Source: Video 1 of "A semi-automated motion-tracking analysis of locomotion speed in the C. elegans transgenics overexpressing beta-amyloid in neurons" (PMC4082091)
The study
The authors film adult C. elegans at several ages and use the Multi-Worm Tracker software to measure crawling speed in wild type (N2) and in strain CL2355, which expresses human beta-amyloid 1-42 in all neurons. They also score egg hatching.

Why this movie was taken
It is the wild-type example at day 7 ("middle-aged" adults; day 5 is one day after egg laying begins), to be compared with a CL2355 movie of the same age. Several worms share one field on an NGM agar plate, filmed through a stereomicroscope with a USB camera. Strains were kept at 15°C with E. coli OP50 as food. There is no fluorescent marker; the paper does not explain the orange colour or the red grid. One panel, no printed clock or scale bar. The paper says 3 min recordings were shortened to 35 s; whether by speeding up or cutting is not clear.

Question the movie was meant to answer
How, if at all, do day 7 wild-type worms change position on the plate over the recording?

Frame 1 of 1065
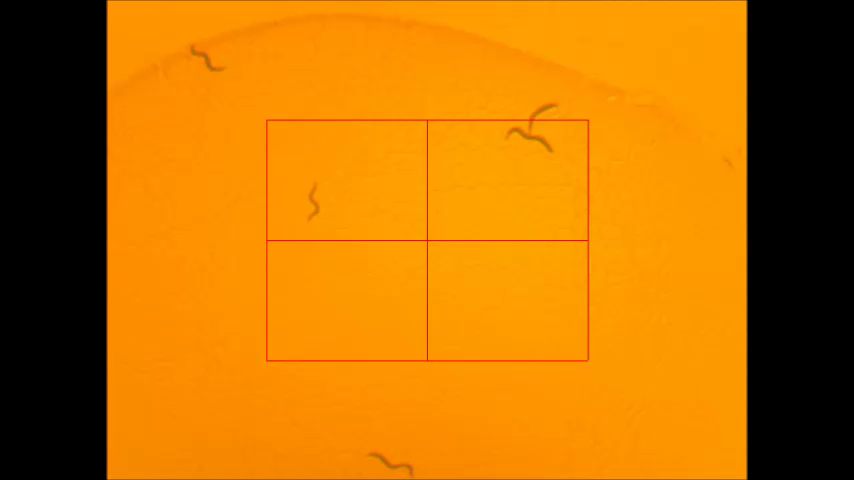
Middle-aged wild-type C. elegans adults lie on agar, each a muscular tube that crawls on its side by sending dorsoventral bends along its body. From other work, cholinergic motor neurons contract the body-wall muscle on one side while GABAergic neurons relax the opposite side. Stretch-sensitive feedback passes each bend toward the tail, and the bends push against the groove the worm presses into the agar film. Command interneurons select forward or backward travel, while food, through dopamine and serotonin, slows crawling. Muscle and motor-neuron output decline with age, so these day 7 animals set the normal baseline against which neuronal beta-amyloid will be judged.

Five worms are clearly visible, and most hold the shallow S-shaped posture of a crawling body, so their bending pattern appears intact; a single frame cannot show whether they are moving, or which end leads. Two worms touch, one's end against the other's mid-body, which could be a chance crossing or a pause at contact. The curved boundary is probably the edge of the OP50 lawn, with one worm lying close to it and the rest inside, apparently on food. Faint sinuous marks in the lawn look like tracks from earlier crawling, so this food has already been explored.

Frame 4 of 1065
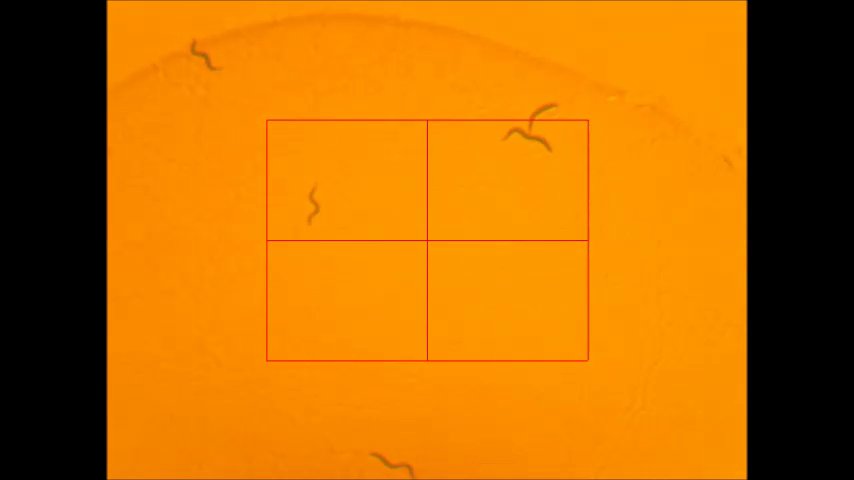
Four of the five worms are crawling, each sliding along its own curved axis so that the rear follows the path of the front. The worm at the lawn edge moves most: its outer end advances across the boundary while its inner end draws in behind. The worm alone inside the lawn, the lower of the touching pair and the worm at the field margin each slip a smaller distance lengthwise. Their S-shapes barely deform as they move, which fits bends travelling backward along the body and gripping the agar with little slip. Direction shows which end leads, but not whether that end is the head, since a reversal would look similar.

The upper worm of the pair stays put, so it is probably pausing, although so short an interval cannot separate a pause from poor motility.

The edge worm covers roughly a tenth of its length or more in three frames. At ordinary playback rates that would be too fast for an adult crawling in real time, so the recording was probably sped up.

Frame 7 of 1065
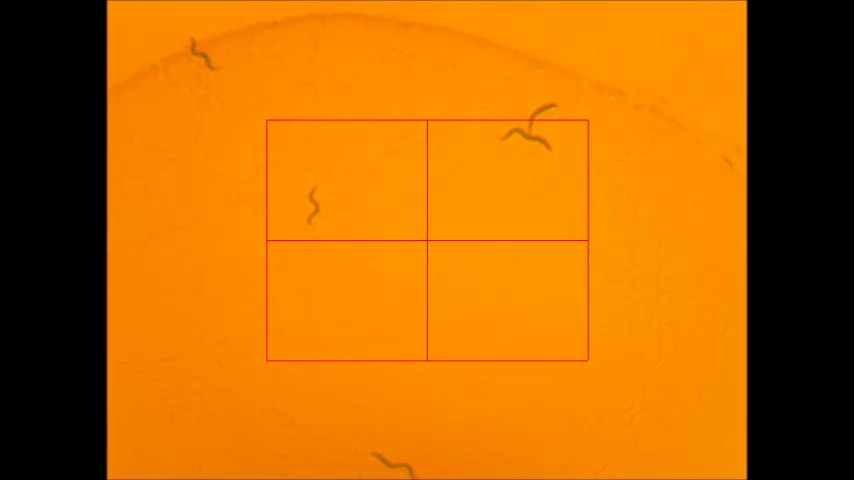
Forward or backward drive now reaches different worms unequally. The edge worm's outer end again advances slightly beyond the lawn boundary, and the lower worm of the touching pair slides a little along its own axis, its end farther from the lawn edge leading. The worm at the field margin also keeps slipping outward along its curve. All three keep nearly the same bends, as expected if each body segment follows the one ahead through the same groove.

The upper worm of the pair still holds its place despite the contact, so its neighbour's slide has not visibly provoked a withdrawal. The lone worm in the lawn has all but stopped after its small slip, keeping both its position and its curve. On food, wild-type worms commonly alternate roaming with slow dwelling, in which they move at low speed and often make short, slow reversals (PMC8660023); that could explain this split, but age-related weakness cannot be excluded so early. The sharper lawn texture is probably video compression, not fresh tracks.

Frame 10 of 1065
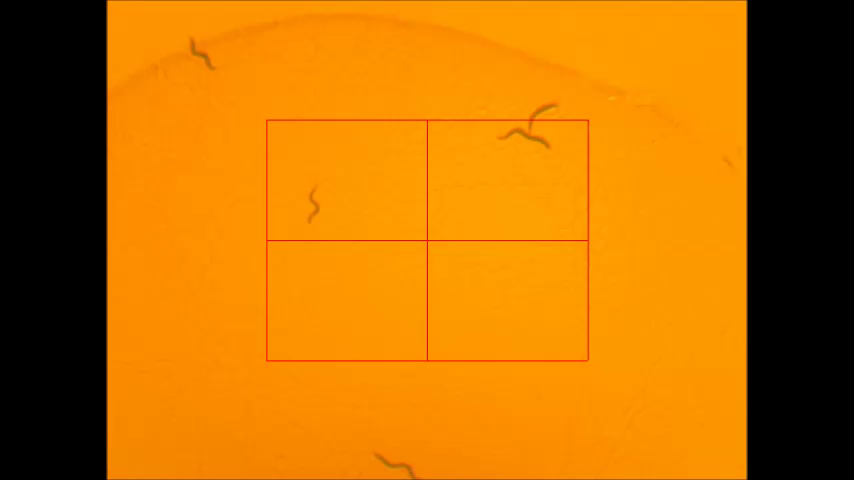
The split between crawling and resting worms continues, and it now includes a worm whose drive is faltering. The edge worm draws in its inner end only slightly and its outer end gains no further ground beyond the lawn boundary, so its outward push has nearly stalled there. The field-margin worm keeps travelling outward: its inner end follows toward the margin while the rest of its body slides out of view. The lower worm of the pair keeps sliding along its own axis with the same end leading. These worms largely keep their curves, which fits body-wall muscle passing bends along the body with little slip.

The upper worm of the pair holds both place and posture, and the lone worm in the lawn almost does, backing by only a sliver of its length. Retained curvature does not distinguish quiet dwelling on food from weaker motor drive. Sustained contact has still triggered no visible escape; in other work, harsher or sharper touch is needed to drive strong withdrawal.

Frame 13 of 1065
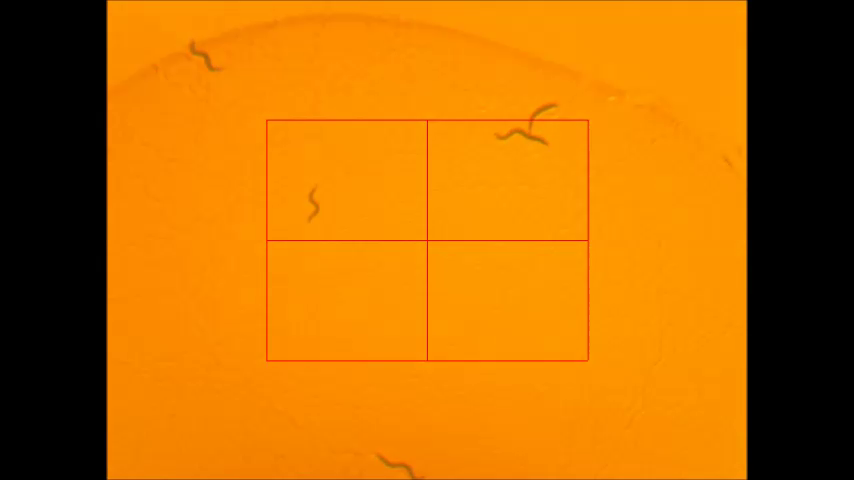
The worm at the lawn edge has switched direction and is backing into the lawn. Its inner end pushes out again into the groove it had just vacated, so the body returns to nearly the shape it held a moment earlier, while its outer end draws back toward the boundary. The slip is less than a fifth of a body length. Such a switch probably reflects a handover from the command interneurons for forward travel (AVB and PVC) to those for backward travel (AVA and partners), which sends the bending wave from the other end. In other work, worms that poke the head past a lawn edge most often answer with a reversal and then resume forward crawling on the food (PMC10752585). That pattern would make the outer end the head, which is likely but not yet proven.

The lower worm of the touching pair still slides with the same end leading, and the field-margin worm continues outward, a little at a time. The upper worm of the pair holds still, and the lone worm shifts too little to call, so both may be dwelling.

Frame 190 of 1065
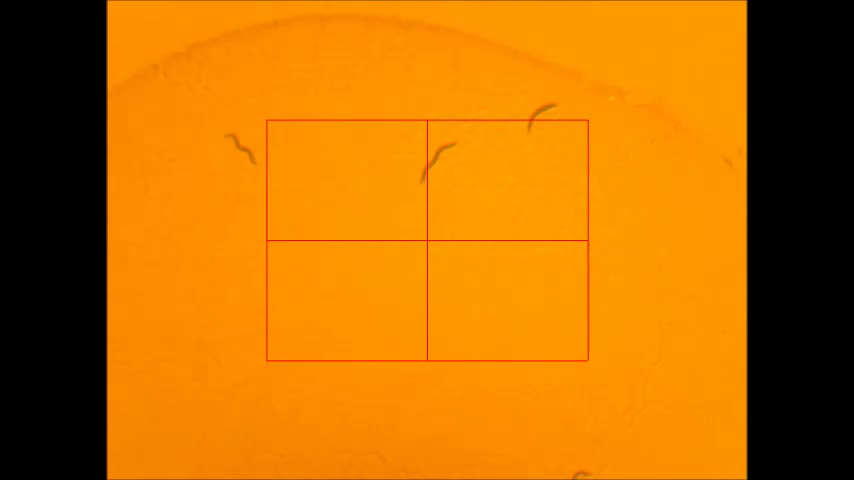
One worm has abandoned the food. The edge worm's outer end, after its brief backing, bends sharply along the boundary and then leads the whole body across it; the worm is wholly outside the lawn by about frame 60 and out of view soon after frame 90. Because the same end leads this sustained run, it is very probably the head. In other work, leaving is the rarest outcome of meeting a lawn edge and tends to arise from the roaming state (PMC10752585).

The lone worm has switched from near rest to roaming. It first backs by roughly a third of a body length, then swings its other end through a turn and crawls nearly two body lengths toward the lawn edge, a reversal and reorientation that probably passes from backward to forward command neurons. The lower worm of the pair has slid free of its neighbour and gone more than a body length deeper into the lawn, same end first, with shallow bends.

The upper worm of the pair keeps the same place and curve even after the contact ended, so a brief pause is unlikely; deep quiescence, age-related immobility or death could explain it. The field-margin worm crawls out of view by about frame 70. A worm of similar length enters farther along the same margin at about frame 177, probably the same animal returning, so counts here reflect traffic as well as motility.

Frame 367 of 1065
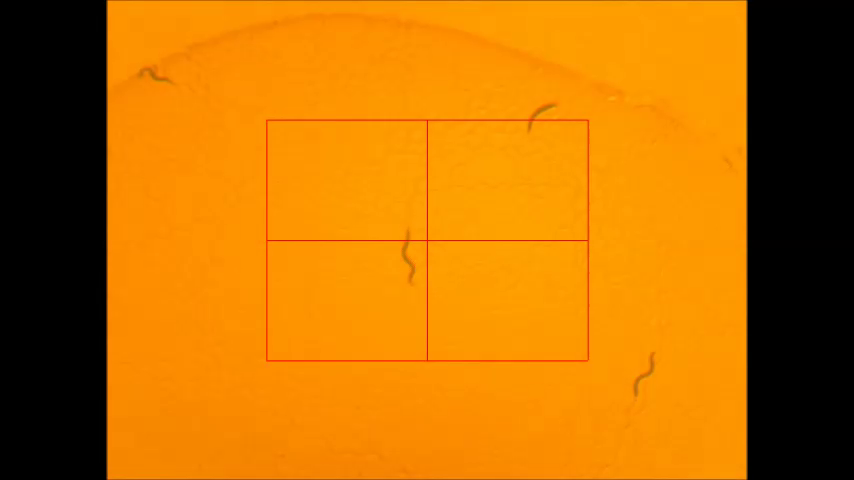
Three of the four visible worms have kept travelling, so at day 7 their motor circuits sustain crawling rather than isolated bends. The former lower worm of the pair has gone roughly one and a half body lengths deeper into the lawn with the same end leading. Its rounder S-shape fits strong dorsoventral alternation. In other work on swimming worms, ageing slows the bending rhythm while coordination is kept until very old age (PMC2877737), and the smooth gait here agrees.

The formerly lone worm has covered more than two body lengths and reached the lawn boundary. Its leading end touches the edge and then bends along it instead of crossing, while the body slows to a near halt. In other work, most worms that meet the edge pause, reverse or carry on inside rather than leave (PMC10752585), and this halt is of that kind. The worm that was entering at the far margin is now fully inside the field. It advances along a faint sinuous trail that was already in the lawn before it arrived, so it may be following an old groove, perhaps its own or another worm's.

The former upper worm remains fixed in place and posture, which favours quiescence, immobility or death over ordinary dwelling, in which worms usually shift about. Position change therefore differs strikingly among worms sharing one plate.

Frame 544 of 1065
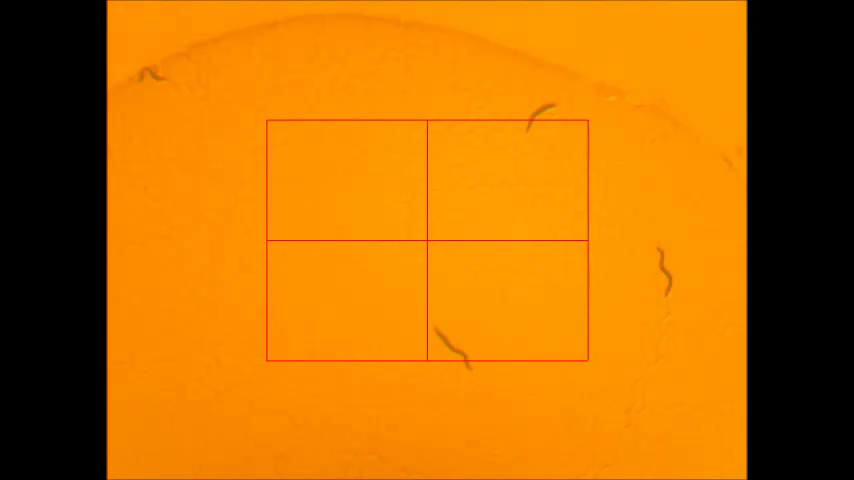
Two worms keep up directed crawling, so day 7 neuromuscular drive still carries animals far across food. The former lower worm of the pair goes about one and a half body lengths deeper and veers sideways, its rear now nearly straight. The far-margin worm covers slightly more, still with the same end leading. Much of its route lies on the sinuous trail that was in the lawn before it came, so the trail behind it is largely an old groove being reused; grooves may guide the body, but that is a guess. If the full 3 min was compressed into 35 s, both net speeds are slow, as expected on food; played in real time they would be unusually fast, which supports a sped-up recording.

The boundary worm shuttles in place. It slides a fraction of a body length out along the edge, backs up in its own groove and slides out again, ending where it began with a tighter bend. Short forward and backward movements with almost no net travel fit dwelling (PMC8660023), here beside the edge.

The former upper worm is alive. Its inner end makes two small nods, at about frames 425-445 and 527-545, while the rest of the body keeps its place and curve. Death is therefore excluded, and quiescence with brief movements, feeding in place or age-related weakness remain.

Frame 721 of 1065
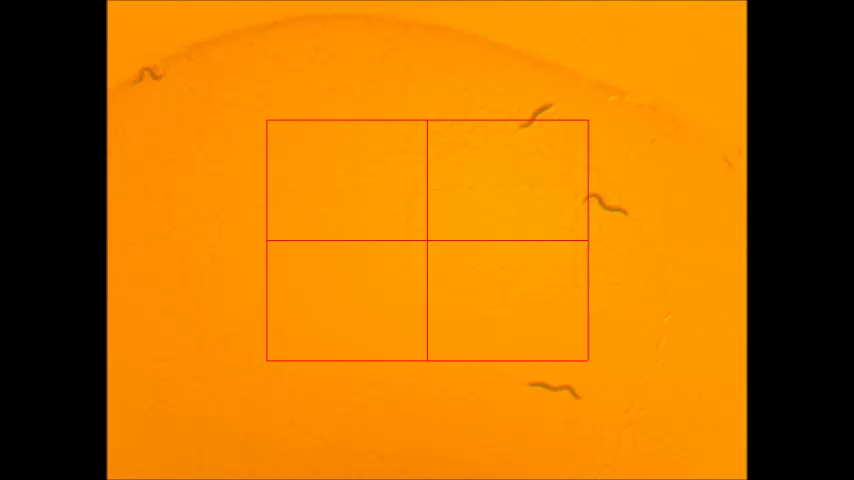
Motor drive rises in the worm that has barely moved since the start, the former upper worm of the pair. Its inner end swings gradually through roughly 60 degrees between about frames 615 and 700, far more than its earlier nods, turning a simple arc into an S. Motor neurons and body-wall muscle can therefore still bend at least part of it strongly. Its outer end follows by only a few hundredths of a body length, so the bend gives almost no travel, which fits quiescence or a weak drive restricted to one end, possibly head movement while feeding.

The two roamers keep going, each covering about one and a half body lengths or a little more. The former lower worm slides on with the same end leading. The far-margin worm has turned across the lawn instead of reaching the edge, still with the same end leading and its tip hooked, so this is steering by biased bending rather than a reversal.

The boundary worm makes a real excursion along the lawn edge. Its outer end leads it about a third of a body length along the boundary, its body straightening against the edge by about frame 690. It then backs up through the same groove, and its inner end emerges lawnward with a fresh bend. Outward travel and backing are thus alternating, with almost no net displacement.

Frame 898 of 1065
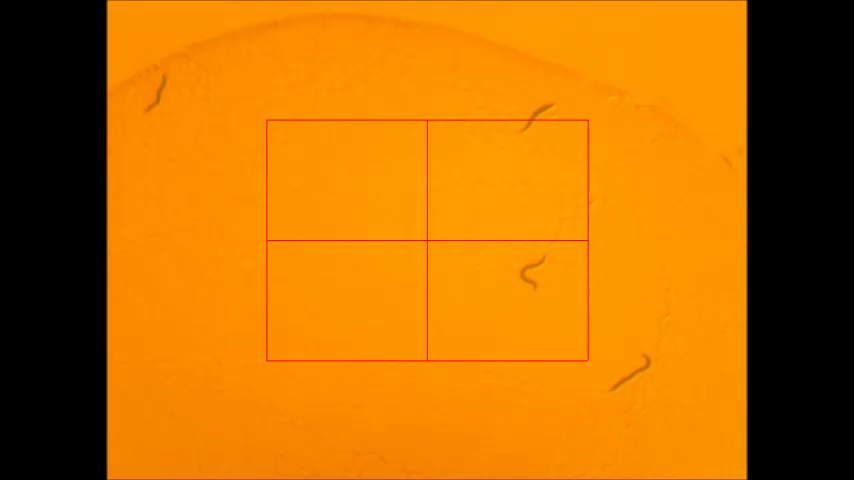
The boundary worm tests the edge once more and then turns back onto the food. After further backing, its outer end pokes across the boundary near frame 809 and is withdrawn as the worm reverses. That same end then curls tightly inward around frames 840-855 and leads the body into the lawn, while the other end trails nearest the edge. A poke, a reversal and a deep turn before renewed crawling match the head-poke reversals described at lawn edges in other work (PMC10752585). The end that leads both outward and inward is very probably the head, so the return is a reorientation and not simply backing away.

The far-margin worm has travelled about one and a half body lengths or more, deeper into the lawn, leaving a fresh track where none was visible before. Its front curls into a deepening bend while its rear draws in along the groove, which fits biased head and neck muscle contraction steering continued crawling.

The former lower worm has gone about one and a quarter body lengths with the same end leading, and curves gradually toward the lawn edge by repeated bends to one side, without reversing. It nearly stops between about frames 845 and 885, when its tip reaches the old sinuous trail, then its front hooks; contact with the groove may have prompted this, but the timing alone cannot show it.

The former upper worm stays in place. Its inner end partly straightens and then bends again, so local movement continues without sustained travel. Quiescence or weak locomotor drive remains likely.

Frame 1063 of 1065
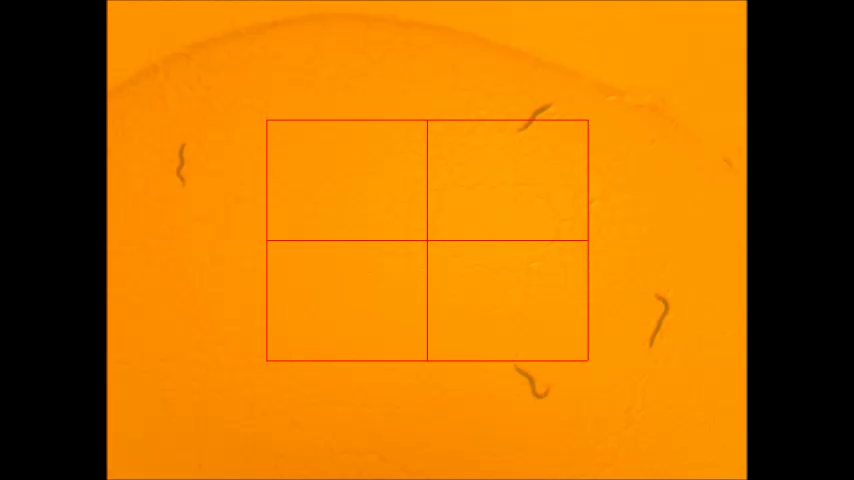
Crawling drive now carries the boundary worm away from the edge: it has gone about one and a half body lengths into the lawn. It first backs slightly, until about frame 925, and its leading end then bends sharply to the other side and sets a new heading. A short reversal followed by a turn is a standard way for a worm to reorient. The end leading now is the one that led it to the edge and back, so this is almost certainly forward crawling. Its earlier hesitation was therefore a temporary shift in behaviour, not failing muscle.

The far-margin worm has covered nearly two body lengths. Its rear draws in while its leading end curls tightly, so bending continues to drive and steer it. The former lower worm has moved about one body length, same end first, running beside the old trail, but holds nearly still at the close, probably pausing.

The former upper worm has shifted by only about a tenth of a body length since the start, although its inner end swings again around frames 970-990. Day 7 wild-type worms thus range from sustained roaming with pauses to near immobility. An average speed would blend these states, so a beta-amyloid comparison needs many worms; position alone cannot separate quiescence from age-related weakness.

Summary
Adult C. elegans crawl by alternating dorsal and ventral body-wall muscle contraction; from other work, motor neurons and stretch feedback pass these bends along the body. Frames are converted at about 30 per second of playback, and real times are probably longer because the recording looks sped up. In the first half second (frames 1–13), the worm at the lawn edge poked outward and backed up, the lower worm of the touching pair slid along, and its partner stayed put. By frame 95 (about 3 s), the edge worm had crossed the boundary and left the field. The lone worm reversed briefly, turned and crawled to the edge by about frame 340 (11 s). It stayed there until about frame 855 (28 s), shuttling back and forth, then reversed, turned and re-entered the lawn head-end first. The kymograph shows this stay; its gap near frames 665–705 is an excursion along the edge. Two roamers, one of which entered at about frame 177, kept travelling and turning until the end, with pauses. The pair's upper worm never left its site, but nodded one end slightly near frames 430 and 535 and swung it widely from about frame 615.

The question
Day 7 wild-type worms change position by sustained, curving crawling, but very unequally. Two roamers each crawled roughly eight or nine body lengths while in view; one worm left the food, one travelled to the lawn edge, waited and returned, and one moved about a tenth of a body length. Continuous tracks between frames 13 and 190 show that the worm that left and the worm that waited are different animals. The movie therefore answers clearly that most worms relocate, by forward runs broken by pauses, short reversals and turns. Absolute speeds cannot be given without a scale and known time compression. Heads are not resolved, but the end leading each sustained run is very probably the head. In the companion movie, taken to be the CL2355 example, the separate worms hold their sites throughout, with only local bending visible; two plates cannot establish an effect of age or beta-amyloid.

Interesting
1. The pair's upper worm stayed at its site while its inner end bent repeatedly. This could be quiescence, feeding in place or age-related weakness. In other work, activating the stop neuron RIS halts crawling while preserving posture (PMC6736843), much like the long frozen arc here. I am confident of the near immobility, not its cause. Prodding, scoring pharyngeal pumping and imaging RIS would separate these.

2. Two worms met the lawn edge and chose differently: one backed up briefly and then left, the other waited, poked out near frame 809, reversed and turned back. In other work, leaving is the rarest response to the edge and is favoured by roaming (PMC10752585). The two outcomes are clear; the sensory cause, such as bacterial density or oxygen, is a guess. Higher magnification, lawns of even thickness and controlled oxygen would test it.

3. One roamer entered along a sinuous trail that was already in the lawn, and the other slowed and turned when it reached that trail. Worms may be guided by old grooves, or the match may be chance. I am fairly sure of the overlap for the first worm, not of guidance. Tracking worms on fresh and pre-grooved lawns would test it.

